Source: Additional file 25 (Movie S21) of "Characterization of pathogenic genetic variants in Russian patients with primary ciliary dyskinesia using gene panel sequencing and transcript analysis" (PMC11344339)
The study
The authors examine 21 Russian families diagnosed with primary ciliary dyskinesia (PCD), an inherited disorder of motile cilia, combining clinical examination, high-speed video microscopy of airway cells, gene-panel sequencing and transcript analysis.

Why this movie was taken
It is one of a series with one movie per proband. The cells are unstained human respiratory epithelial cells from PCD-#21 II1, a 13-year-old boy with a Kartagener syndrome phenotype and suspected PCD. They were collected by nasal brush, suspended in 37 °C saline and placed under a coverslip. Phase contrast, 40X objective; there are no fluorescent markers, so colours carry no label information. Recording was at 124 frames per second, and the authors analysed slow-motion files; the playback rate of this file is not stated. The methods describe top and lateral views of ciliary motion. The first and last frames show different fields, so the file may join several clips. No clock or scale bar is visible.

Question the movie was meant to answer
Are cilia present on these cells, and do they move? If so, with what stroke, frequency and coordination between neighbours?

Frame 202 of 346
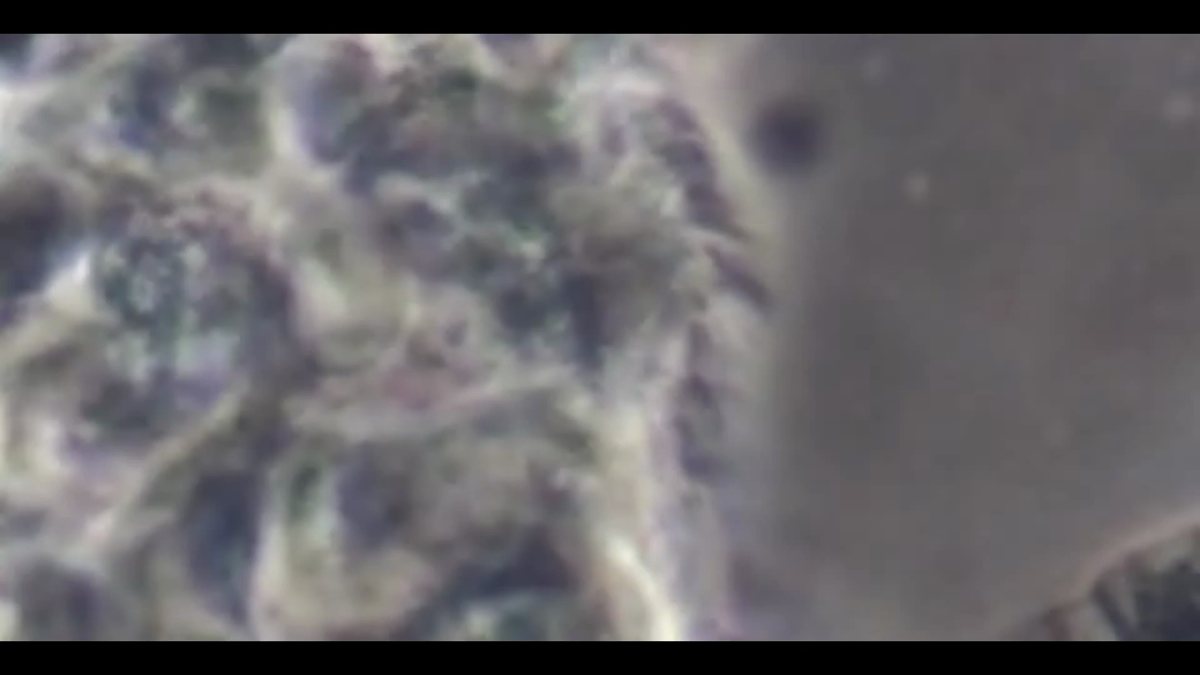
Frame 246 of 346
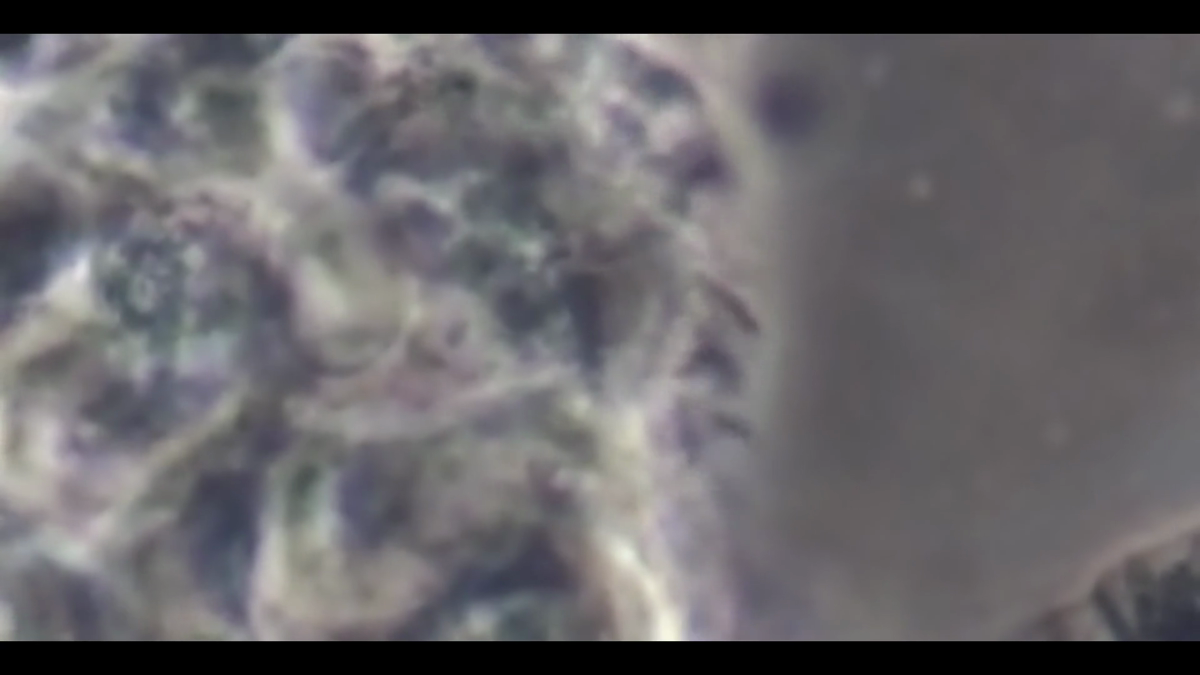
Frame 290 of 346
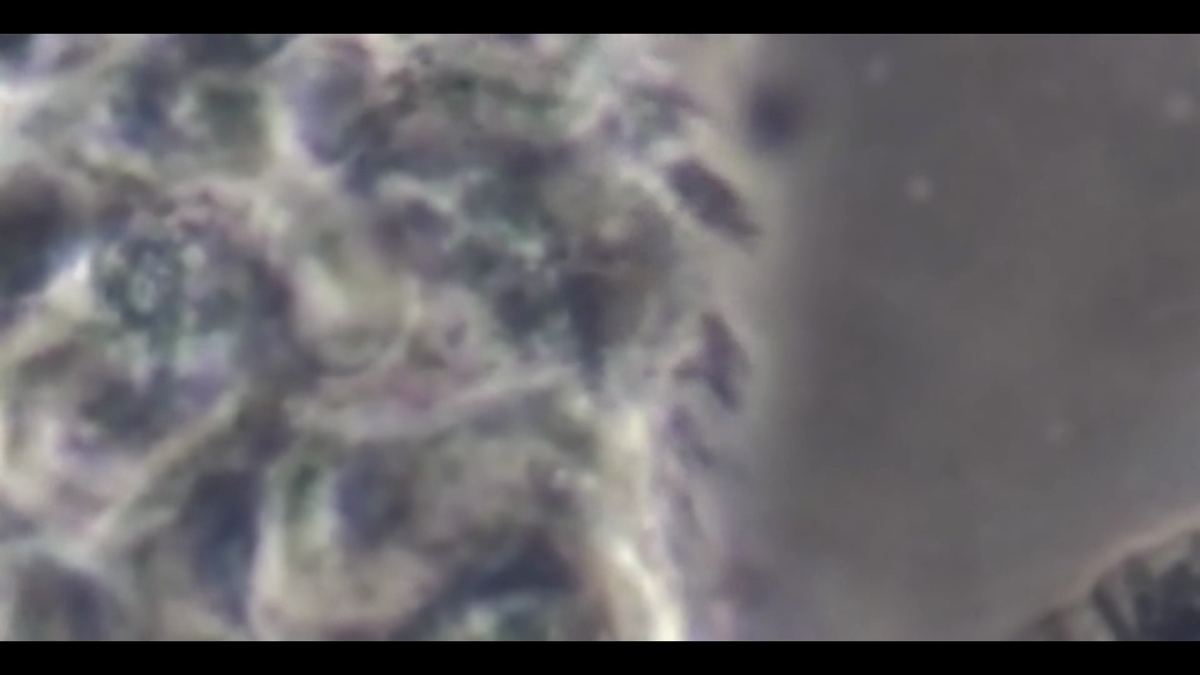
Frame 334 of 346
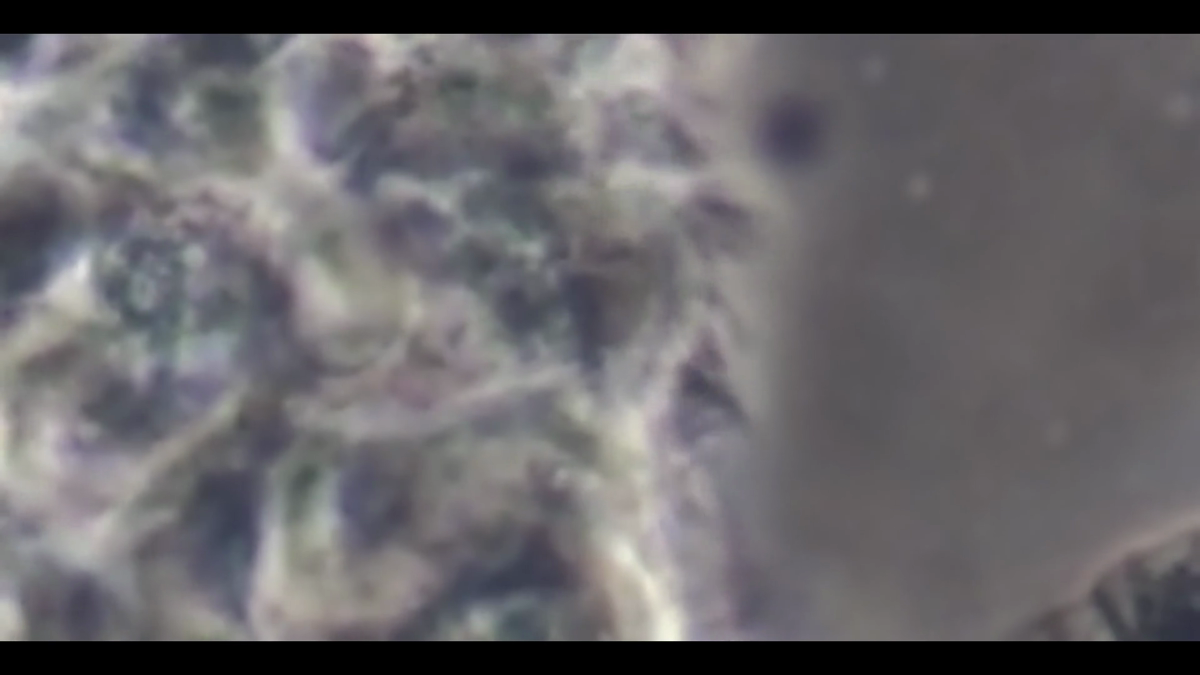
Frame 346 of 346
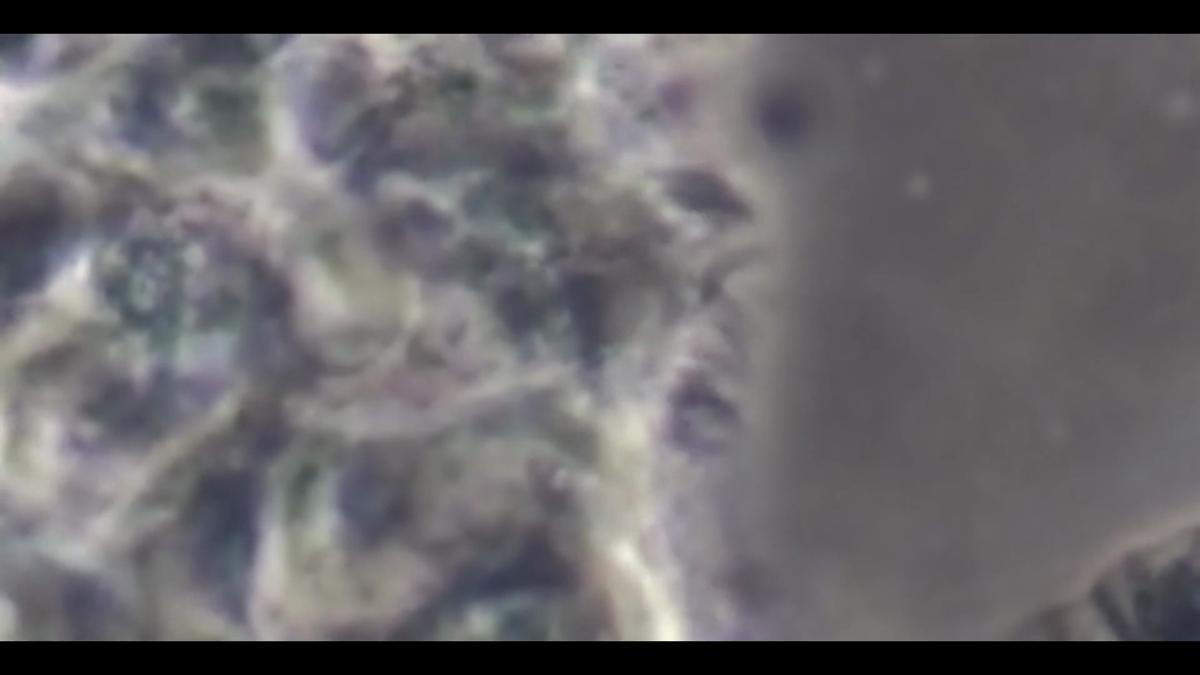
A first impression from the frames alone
Possible period-doubled ciliary beat: upper tufts repeat every second beat of the lowest cilia, and a nearby body swings strongly and weakly in turn. Frames: the lowest cilia repeat about every 13 frames and the dark body every 13 to 14. The upper and middle tufts repeat about every 24 to 27, and the body alternates large and small swings. Similar upper-tuft postures recur in widely spaced frames (for example 208 and 237, or 316 and 346). Inference: the tufts may alternate two different strokes (a subharmonic), or two overlapping ciliary groups may beat in alternation. Partly lost dynein activity or drag between bunched shafts could destabilise a simple beat. Skipped camera frames are a serious rival: a jump every 4 file frames would sample alternate 14-frame beats at different phases and mimic doubling. The alternating swing size and the undoubled lowest cilia make that less complete as an explanation.

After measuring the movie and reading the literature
Slow tufts beside cilia beating twice as fast
On one strip of nasal lining from a boy with suspected PCD, some tufts of cilia make one slow stroke in about the time that cilia further along the same edge make two, which looks more like groups running at different speeds than one tuft alternating two strokes.

What could not be tested comes first: whether the tufts are one bundle or two, whether they belong to separate cells, and whether slow and fast beats are locked. All claims concern one field with about five slow cycles.

Ciliary tufts along an airway border usually share a rate with small delays. The first reader thought the upper tufts repeat only every second beat of the lowest cilia, perhaps by alternating two strokes.

The long repeat is there. Upper and middle tufts recur at about 26 file frames and cilia at y 430-520 at 12.4; the very lowest strip is weaker and less regular. Skipped frames are a poor explanation: a simulated 13-frame beat with the file's skips gains no half-frequency power, and the low cilia under the same skips are undoubled.

The alternating-stroke idea fails in the clearest place. In 10 of 10 middle-tuft patches the pattern is anticorrelated half a period later, as in one slow stroke. Optical flow was too mixed to confirm this independently. Three of 11 upper patches and the dark body do resemble themselves at both half and full period, as alternation would require, but overlapping slow and fast groups would give the same. The body's large-small swings are visible, yet tests range from p 0.03 on a chosen subset to 0.62.

The best reading is side-by-side groups at different rates. The fast groups differ too: body and low cilia drift 0.69 cycle apart. Against this reading, the ratios are close to 2 and the middle tuft drifts only 0.14 cycle from the low cilia, which unrelated rates would do about 7% of the time. Locking therefore stays open. If each skip lost one frame at 124 fps the rates would be near 3.7 and 7 to 8 Hz; this is not established.

Among five other movies, one (MOESM24) has a 24-frame patch among faster ones, a hint that mixed rates are not unique. This patient's first field has none in 24 periodic patches. MOESM23 has unexplained 40-frame repeats, and several clips test little.

The paper reports asynchronous beating in this boy and mosaic motility in the MOESM24 patient; the beat-pattern table, Additional file 3, was not available. Frequency patches are known in zebrafish. What remains is a near two-fold step in one human field, worth checking in the raw recording; its cause is untested.

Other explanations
1. Period doubling of one tuft (alternating strokes). For: 3 of 11 upper patches, 3 of 3 body patches, visible body alternation from about frame 240. Against: 10 of 10 middle-tuft patches lack a half-period repeat (a very unequal alternation would still pass); body alternation p 0.03-0.62 by test. About 8%.
2. 2:1 locking of slow to fast groups. For: ratio near 2; middle-low drift 0.14 cycle. Undecided: other pairs drift 0.26-0.61 fast cycles over 121 frames; chance of the observed drift for unrelated rates is 7% (middle-low), 20% (top-body), 29% (middle-body), uncorrected for choosing among pairs. About 15%.
3. Skipped frames mimicking doubling. Against: simulation, and the undoubled low cilia under the same skips. For: unexplained 40-frame repeats in MOESM23. About 3%.
4. Second harmonic of a slow beat (cilia passing a point twice). Probably contributes to the 13-frame term in upper tufts; does not explain the low cilia. About 4% as the whole story.

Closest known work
PMC9940908 (opened by keyword) is nearest: zebrafish nose and brain cilia have heterogeneous beat frequency arranged in local patches, cilia of one cell tend to share a rate, and synchronization is local. Same: neighbouring groups at different rates on one epithelium. Differs: healthy fish, rates described as slightly different. Left as new here: only a near two-fold step between adjacent groups on a human sample, in one field.
PMC3973360 (opened): coupled Chlamydomonas flagella; keyword search for 2:1, subharmonic, period doubling and slip returned no match, so not used as precedent.
PMC7616080 and PMC5383814 (search openings only): antiphase algal flagella with a higher-frequency mode; nonlinear flagellar theory. Neither opening mentions period doubling.
Eight searches showed no title or opening reporting period-doubled airway ciliary beating.

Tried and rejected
Optical-flow stroke counts: spectra split among about 26, 15, 12.5, 7 and shorter periods, including a 15.6-frame main peak at y 90-150 and a 7.2-frame main peak at y 240-340, so they do not confirm a single slow stroke in the middle tuft. Lomb-Scargle of the body with several skip sizes did not identify how many frames are lost; fit was best with no correction, so hertz values are uncertain. Simple detection of large steps added false ones; a 3.5-frame lattice was used for spectra. Phase-locking values were not used as evidence because filters and 121 frames inflate them. The folded 26.5-frame average could not separate one bundle from two. My first report gave 23 patches at period 22-30 in the second field; the histogram says 26. Two further folders on disk, not opened by me, were not analysed.

